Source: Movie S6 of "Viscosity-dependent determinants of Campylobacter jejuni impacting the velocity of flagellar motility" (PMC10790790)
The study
The authors record individual cells of C. jejuni strain 81-176, a bacterium with a single flagellum at each pole, in liquid media of different viscosities, and compare wild type with mutants of two genes, vidA (Cjj81176_0996) and vidB (Cjj81176_1107).

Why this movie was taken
It shows the double deletion mutant (vidA and vidB both removed) at high viscosity, 40 cP, as one of a set covering several strains at 1 or 40 cP. According to the methods, cells were grown 24 h as standing cultures at 37°C in low oxygen in Mueller-Hinton broth thickened with methylcellulose, diluted in medium of the same viscosity, and placed on a slide under a cover slip. Single dark-field view, 100x objective; there is no fluorescent marker, and cells appear bright on a dark background. The black bands at left and right are padding. No clock, scale bar or label is visible in the supplied frames; frame interval and real duration are not stated, and some frames are repeats.

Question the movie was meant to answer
How, if at all, do cells lacking both genes move in high-viscosity medium?

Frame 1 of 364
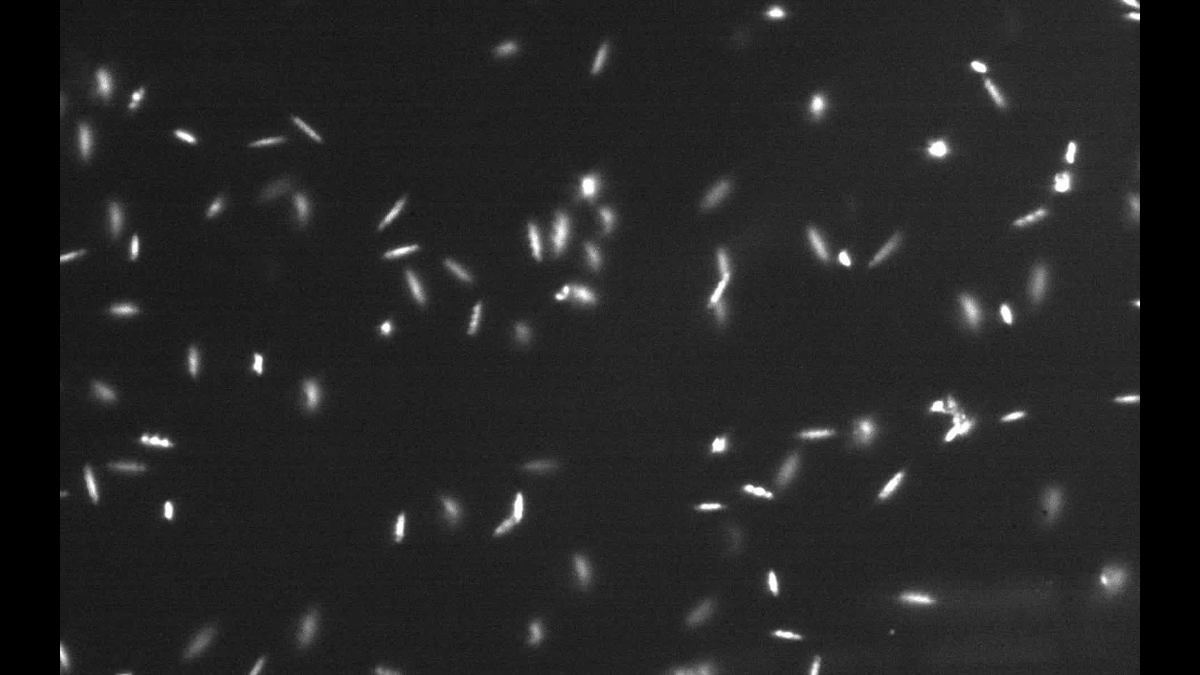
Each bright body is probably a single *Campylobacter jejuni* cell, a short helical rod that in wild type carries one flagellum at each pole. Ion flow through a motor at each flagellum's base turns a helical filament. From other work, during swimming the leading filament wraps back around the cell body while the trailing one pushes behind, so the two opposed propellers thrust the same way; the helical body helps with wrapping and unwrapping when the cell reverses. *C. jejuni* is also known for swimming well in viscous fluids resembling the gut mucus it colonises.

Here the cells lack both vidA and vidB and sit in methylcellulose-thickened medium, about 40 times as viscous as water. The test is whether they still generate enough thrust to travel, and how fast or how steadily.

The population is mostly separate rods at many orientations, with no common heading. Some show a beaded outline, consistent with a helical body, and blurred cells lie at other depths, so the cells are suspended through the fluid. Compact bright spots could be rods seen end-on or coccoid cells. A few cells are joined in V-shaped pairs, perhaps after division, and one clump holds several. The filaments are not resolved, so this still frame cannot show whether flagella are present or turning.

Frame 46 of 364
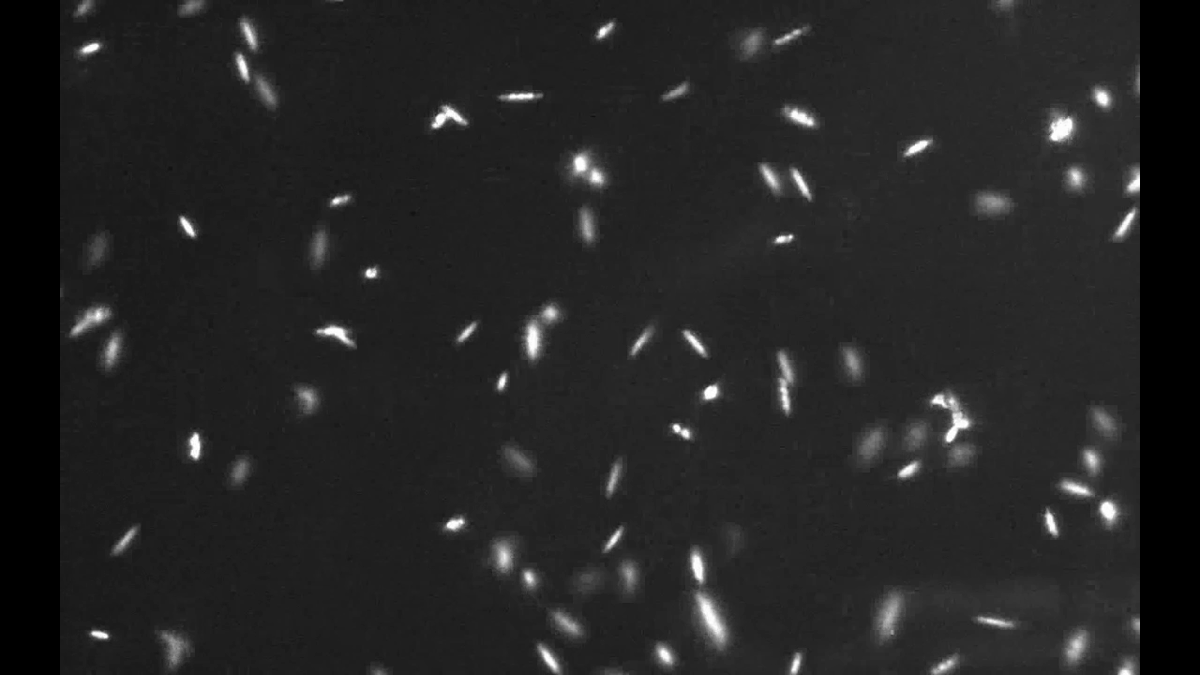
Most of the double-mutant cells are swimming at 40 cP, so at least one flagellar motor per swimming cell probably still delivers enough torque to turn its filament against the viscous load. Nearly every separate rod has left its earlier place, others have taken new positions, and the spacing between neighbours is lost within a few frames. Brownian motion would barely move a cell this size in such thick fluid, and flow would carry the group together.

A few cells show what passive transport looks like. Several compact bright bodies creep slowly the same way, no more than a body length or two, while the clump of cells stays put, probably stuck to the glass. Since these bodies remain compact throughout, they are more likely coccoid or non-swimming cells than rods briefly seen end-on.

Loss of vidA and vidB therefore does not abolish motility here, but this view alone cannot show whether speed or reversal rate is altered.

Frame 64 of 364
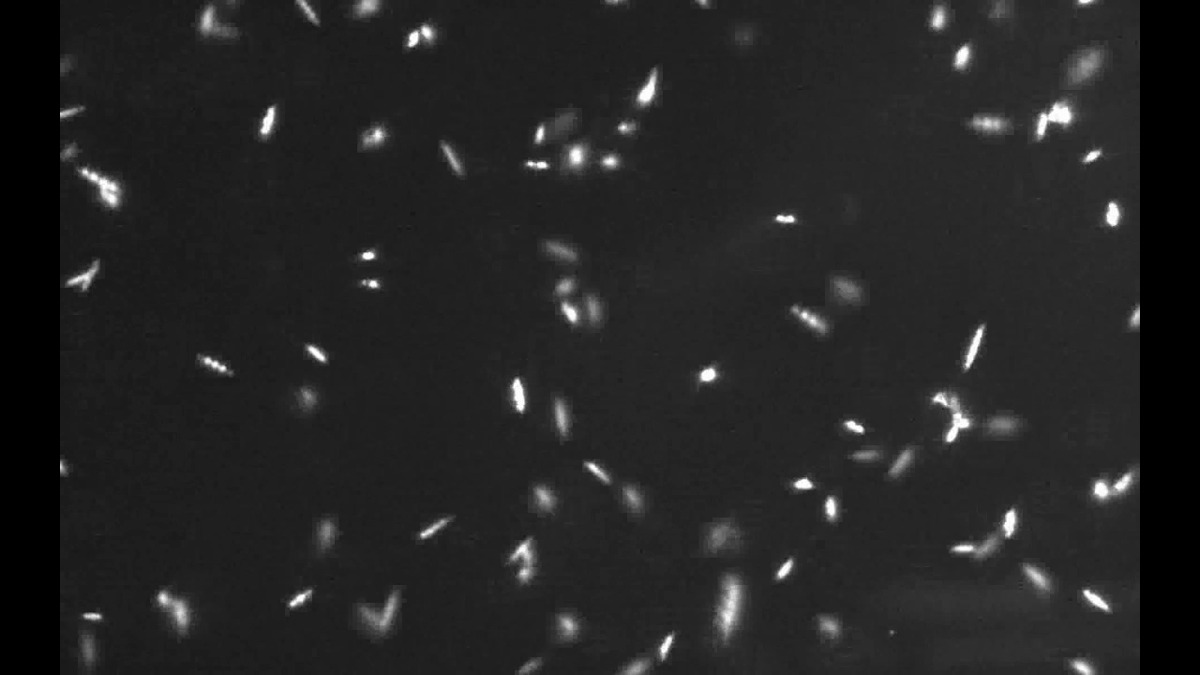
The double mutant's swimming is persistent as well as present: individual cells can now be followed along directed paths. One long, beaded rod starts out of focus, rises into focus, crosses the stuck clump without being captured and continues beyond it, covering about five body lengths roughly along its own axis. A shorter rod nearby travels a comparable number of its own lengths in nearly the opposite direction. The compact bodies creep less than a body length, so drift cannot explain either path.

Neither cell shows an obvious reversal, so their motors probably kept one rotation sense, with the two flagella working together rather than against each other. That coordination is inferred, since the filaments remain unresolved.

The long rod briefly formed a V with another cell before moving on alone, so some V shapes are crossing swimmers rather than the recently divided pairs I suggested earlier.

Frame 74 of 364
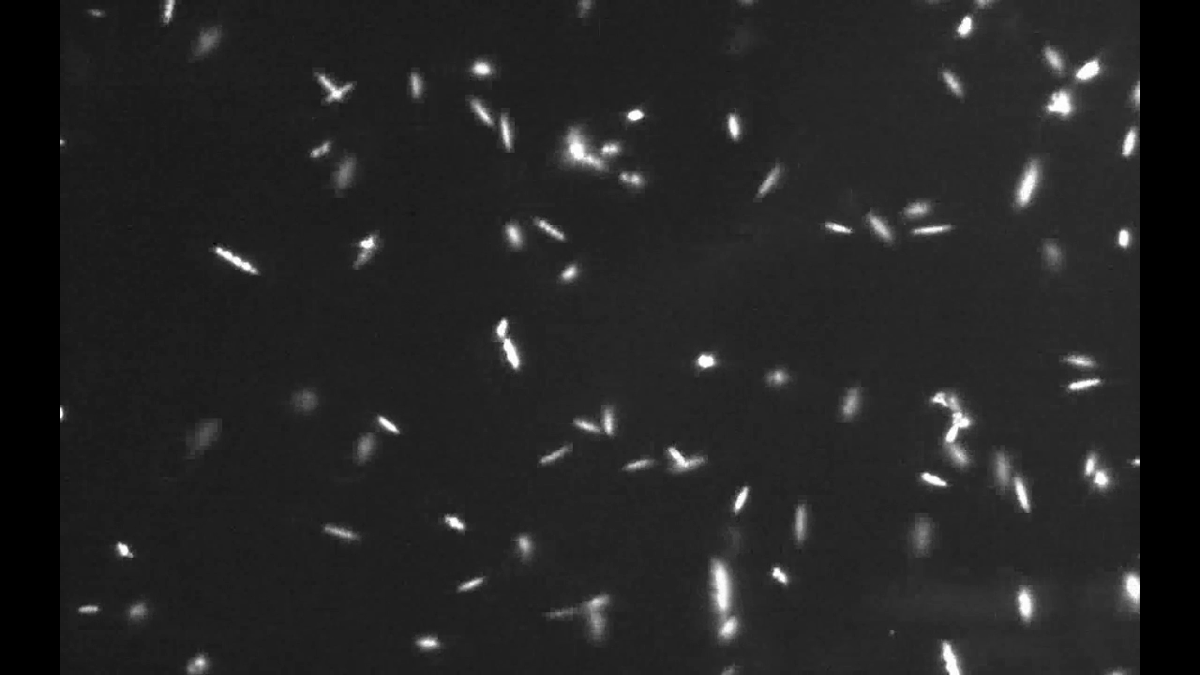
The double-mutant cells keep swimming persistently but at clearly different speeds, so probably not all of them get the same net thrust. A long rod above the stuck clump travels straight along its own axis for about three body lengths, leaving sharp focus at the end. Early in the interval, a blurred rod passes the clump at another depth faster still, while a short rod on the far side moves only about half as fast as the long one. The short rod stays in focus, so a steep tilt does not explain its slowness; weaker motors or only one working flagellum might.

These three do not visibly reverse, but another cell does. A bright rod left of centre stops its slow advance, then backs up about one and a half lengths along its own axis, its tilt almost unchanged, so its motors have probably switched and exchanged the leading and trailing poles.

One compact body creeps opposite to its slow-drifting neighbours, so my earlier reading of such bodies as passive does not fit all of them; it may be a weak swimmer. Without wild type alongside, this speed spread cannot be assigned to losing vidA and vidB.

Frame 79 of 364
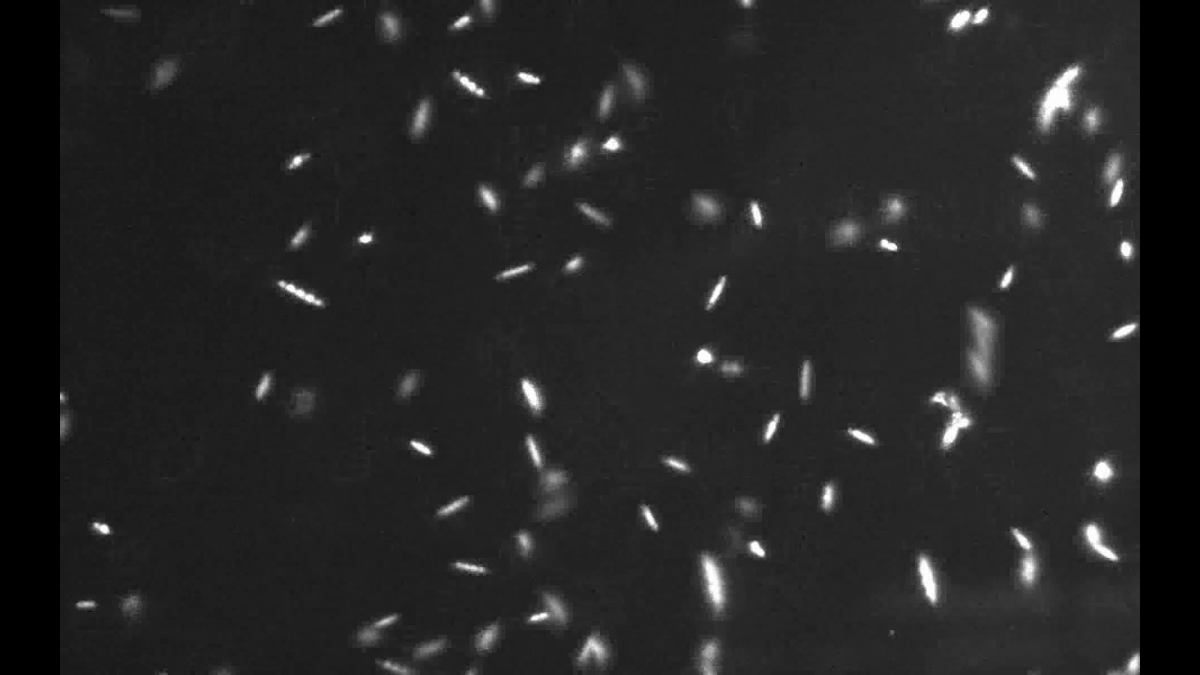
The double mutant's speed differences hold even between close neighbours sharing the same heading. In the middle of the field, a slim rod starts just behind a brighter one, draws alongside, and ends ahead of it, covering about three body lengths while the other covers just over one. Both stay in reasonable focus and neither sticks, so local drift or a steep tilt cannot easily explain the gap. Different motor output, flagellar arrangement or drag from body size or nearby glass might.

The brighter rod is the one that backed up in the last interval, and it now goes forward again at much the same tilt. It has therefore probably reversed a second time, and its slowness may partly reflect the time spent turning its thrust around.

A long, beaded rod elsewhere also advances only about one body length, steadily along its own axis, so slow swimming can still be directed. Left of the stuck clump, two rods pass closely in opposite directions, again ruling out bulk flow.

A loose crowd in the upper middle of the field has largely dispersed, with a beaded rod swimming out and two compact bodies left in place, so much of it was crossing cells rather than an adherent aggregate.

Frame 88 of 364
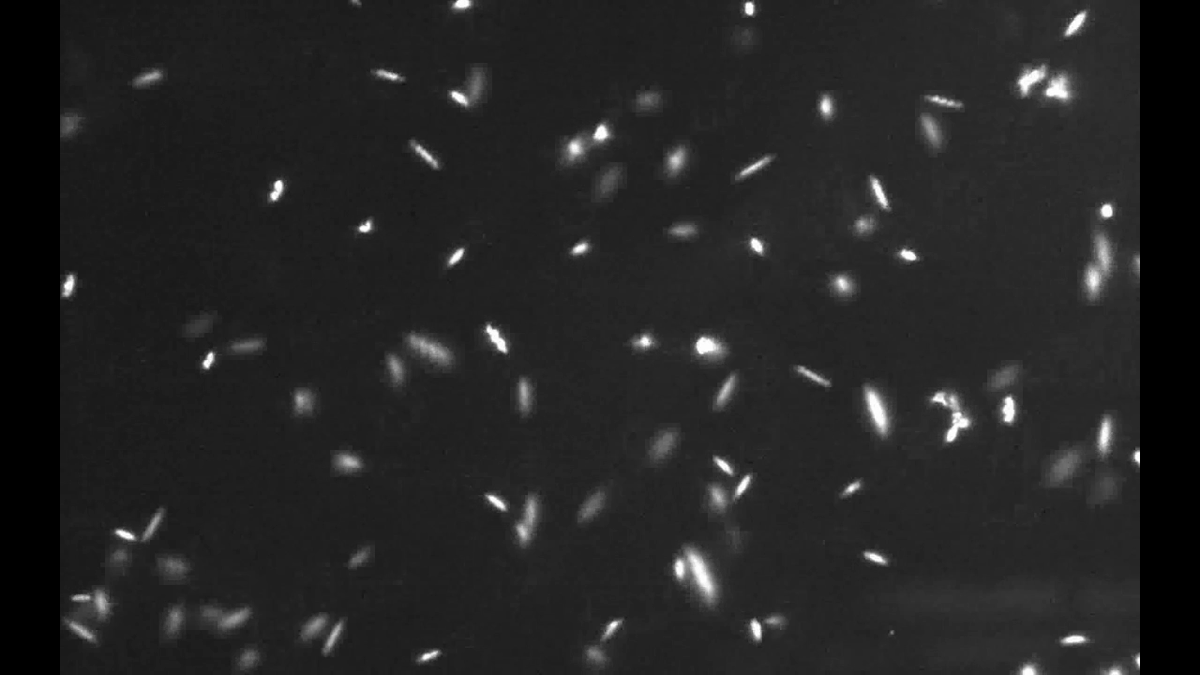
The double mutant contains swimming and non-swimming rods of similar size, so the speed spread cannot come from body drag alone. A bright rod swims more than three body lengths along its own axis toward the stuck clump. Another equally long rod, near the lower edge of the field, shifts only about as far as the slow-drifting compact bodies. It could lack working flagella, have stalled motors, or have two flagella pulling against each other.

The bright, shorter rod left of centre, the one overtaken earlier, reverses again: it slows to a stop, then backs up nearly two body lengths along the line it came by, without turning around. Labelled-flagella work shows how *C. jejuni* does this: the wrapped leading filament switches, unwraps and becomes the trailing one while the other wraps (PMC7332011). The filaments are unresolved here, so that mechanism is inferred.

Encounters do not trap the swimmers. A small rod crosses the bright one near the clump and emerges alone, while the long beaded rod keeps its heading as it leaves focus, so its steady thrust lasts for several body lengths.

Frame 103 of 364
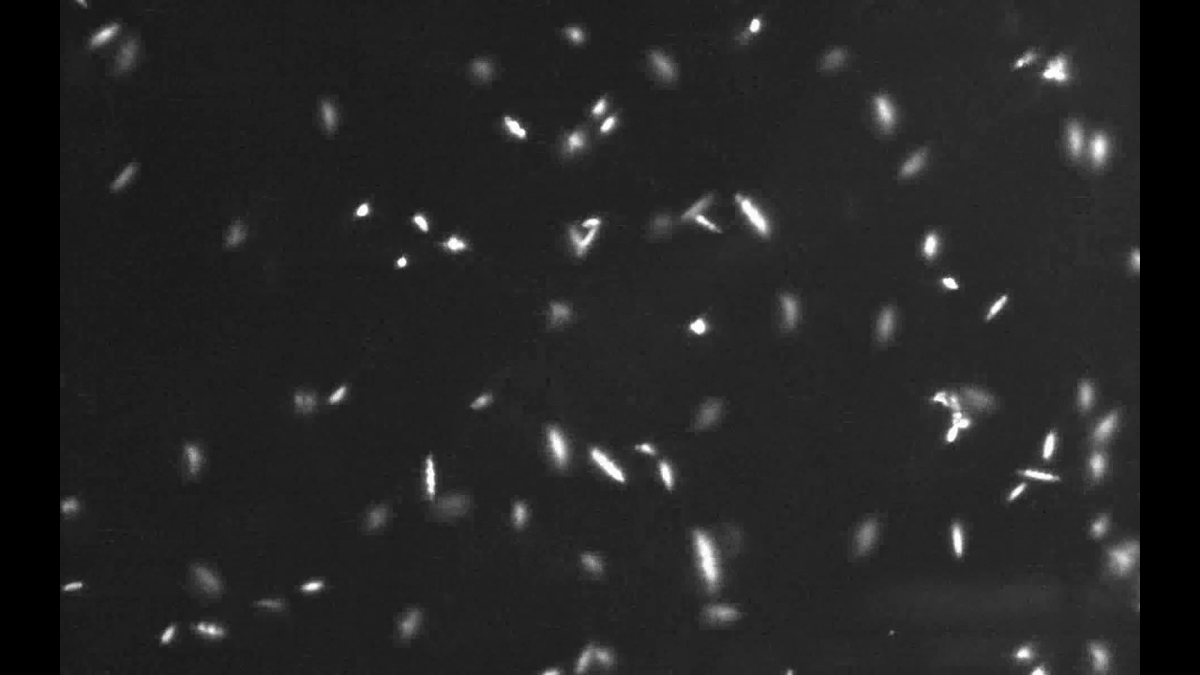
The double mutant's swimmers keep up directed thrust for several body lengths, even across a pause. The bright rod that was approaching the stuck clump slows almost to a stop beside it, then swims on past, covering about four body lengths on nearly the same heading. It does not reverse. Its motors may have slowed, or switched without the two filaments exchanging roles: in other work, cells that fail to unwrap the leading filament run, pause and run on in the same direction (PMC7332011). Brief contact with the clump or the glass could look the same.

Left of centre, a long, beaded rod rises into focus and overtakes the shorter, bright rod, covering about four of its lengths against the other's three. The short rod was backing up as the interval began and then swims forward beside its neighbour, so it has probably reversed once more. The two touch for several frames, then separate, so contact does not bind them.

The long rod near the lower edge still only drifts and tilts slightly. Its lack of propulsion therefore looks sustained rather than a momentary pause, although missing flagella, stalled motors and opposed motors all remain possible.

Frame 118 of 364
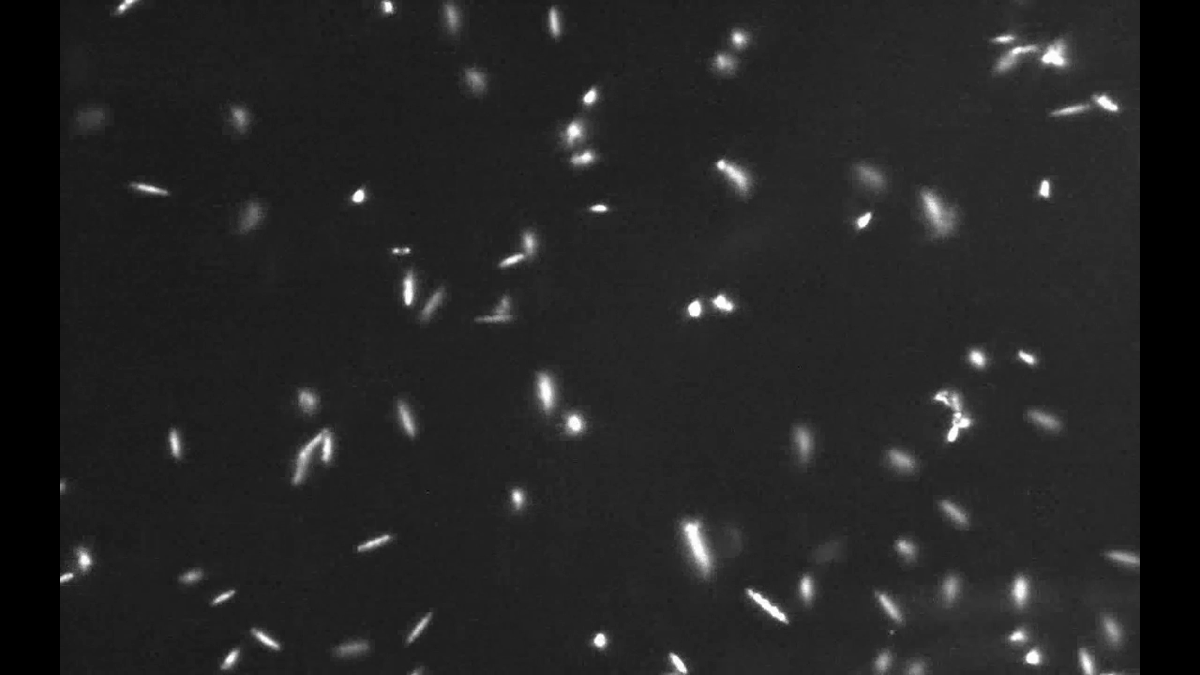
The double mutant's swimmers can push past stationary neighbours without dragging them along, so their thrust does not depend on local flow. The bright, beaded rod in the middle of the field swims four to five body lengths along its own axis, passing across the long non-swimming rod and emerging on the same heading. The non-swimmer barely shifts, so its lack of propulsion still looks sustained.

Thrust can also stop abruptly. The bright rod that swam past the stuck clump is now in the upper field: it advances slightly more than one body length, then halts and creeps back by less than half a length without turning. Its motors may have begun a reversal with weak thrust, its two flagella may oppose each other, or its motors may have slowed; temporary surface contact could look similar.

Above the stuck clump, a compact body stays put until a short rod departs from the same spot along a straight path. If this is one cell, I was too quick to treat all compact bodies as coccoid or non-swimming; some may be short or end-on rods that have paused.

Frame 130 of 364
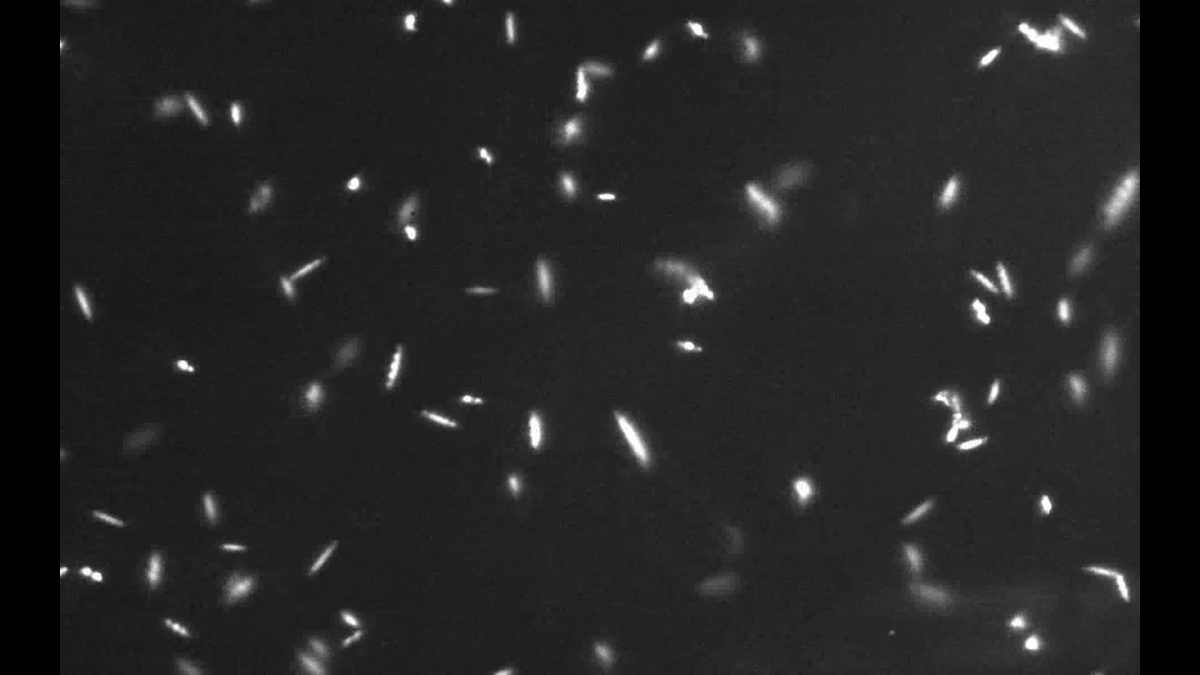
The double mutant's propulsion can be off for long periods without being lost. The long rod near the lower edge, followed without a break as the earlier non-swimmer, now speeds up and travels about two body lengths along its own axis without turning. It therefore has at least one working flagellum and motor. Its two flagella may have stopped opposing each other, stalled motors may have restarted, or a surface attachment may have released. The beaded rod that had crossed it swims on out of view on its original heading.

Near the stuck clump, a slim rod makes a steady run of about eight to nine body lengths toward a pair of compact bodies, ending over them. A rod ahead of it on a similar heading comes into sharp focus, slows, and is overtaken just short of the pair, again showing unequal thrust between neighbours. Whether the slim rod contacts the pair is uncertain.

A blurred, elongated cell between them shifts about one length, then sharpens into a compact spot while holding its place. It has probably tilted toward end-on, supporting the idea that some compact bodies are rods.

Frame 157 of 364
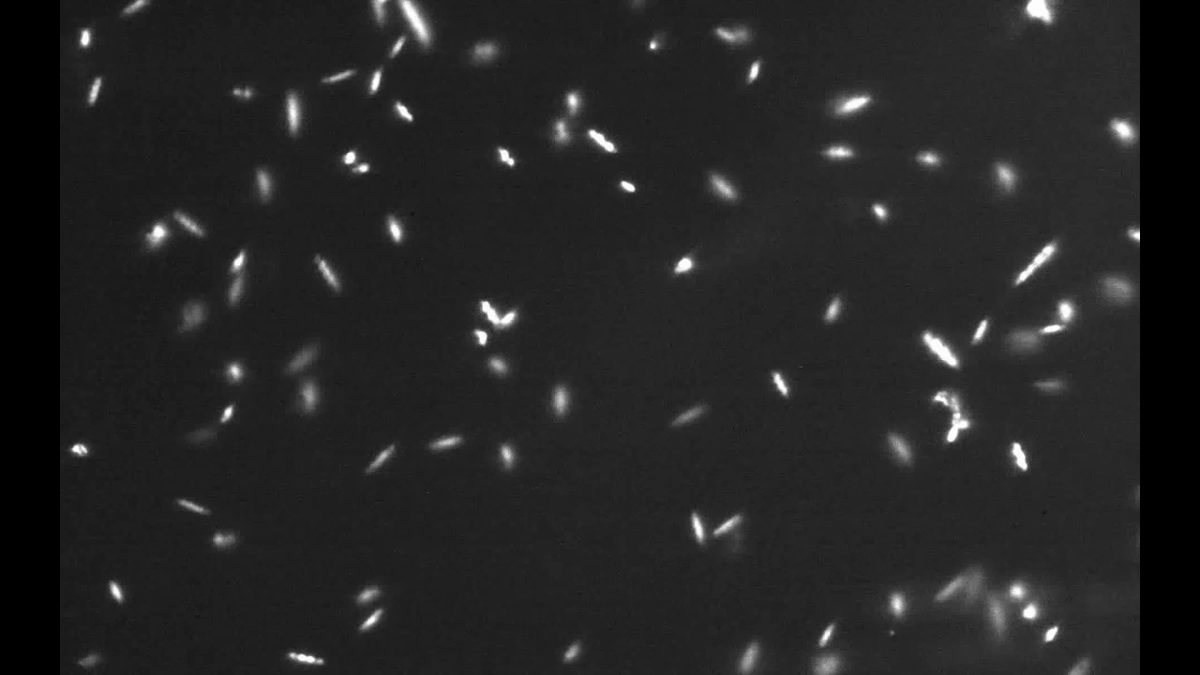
The double mutant can sustain thrust over a long run, even in a cell that had long been idle. The long, beaded rod that was a non-swimmer near the lower edge now swims seven to eight body lengths along its own axis through the middle of the field, without turning or visibly reversing as it loses sharp focus and passes other cells. At this scale a bacterium has almost no inertia and stops as soon as thrust does, so its motors must have driven it nearly continuously.

A reversal can also build slowly. The bright, thick rod that halted above the stuck clump creeps backward about one and a half lengths, then moves roughly four times faster along the same axis, covering about three lengths in half the time. It is now going the opposite way to its earlier run without having turned its body, so its leading and trailing poles have probably exchanged roles. Its second flagellum may have begun cooperating only late, or drag from nearby glass may have fallen.

The compact spot between the clump and the compact pair probably opens out into a slim rod, which swims to the clump, so that spot was a rod seen end-on. The slim rod that had reached the compact pair is soon gone, leaving one compact body, so contact there probably did not capture it.

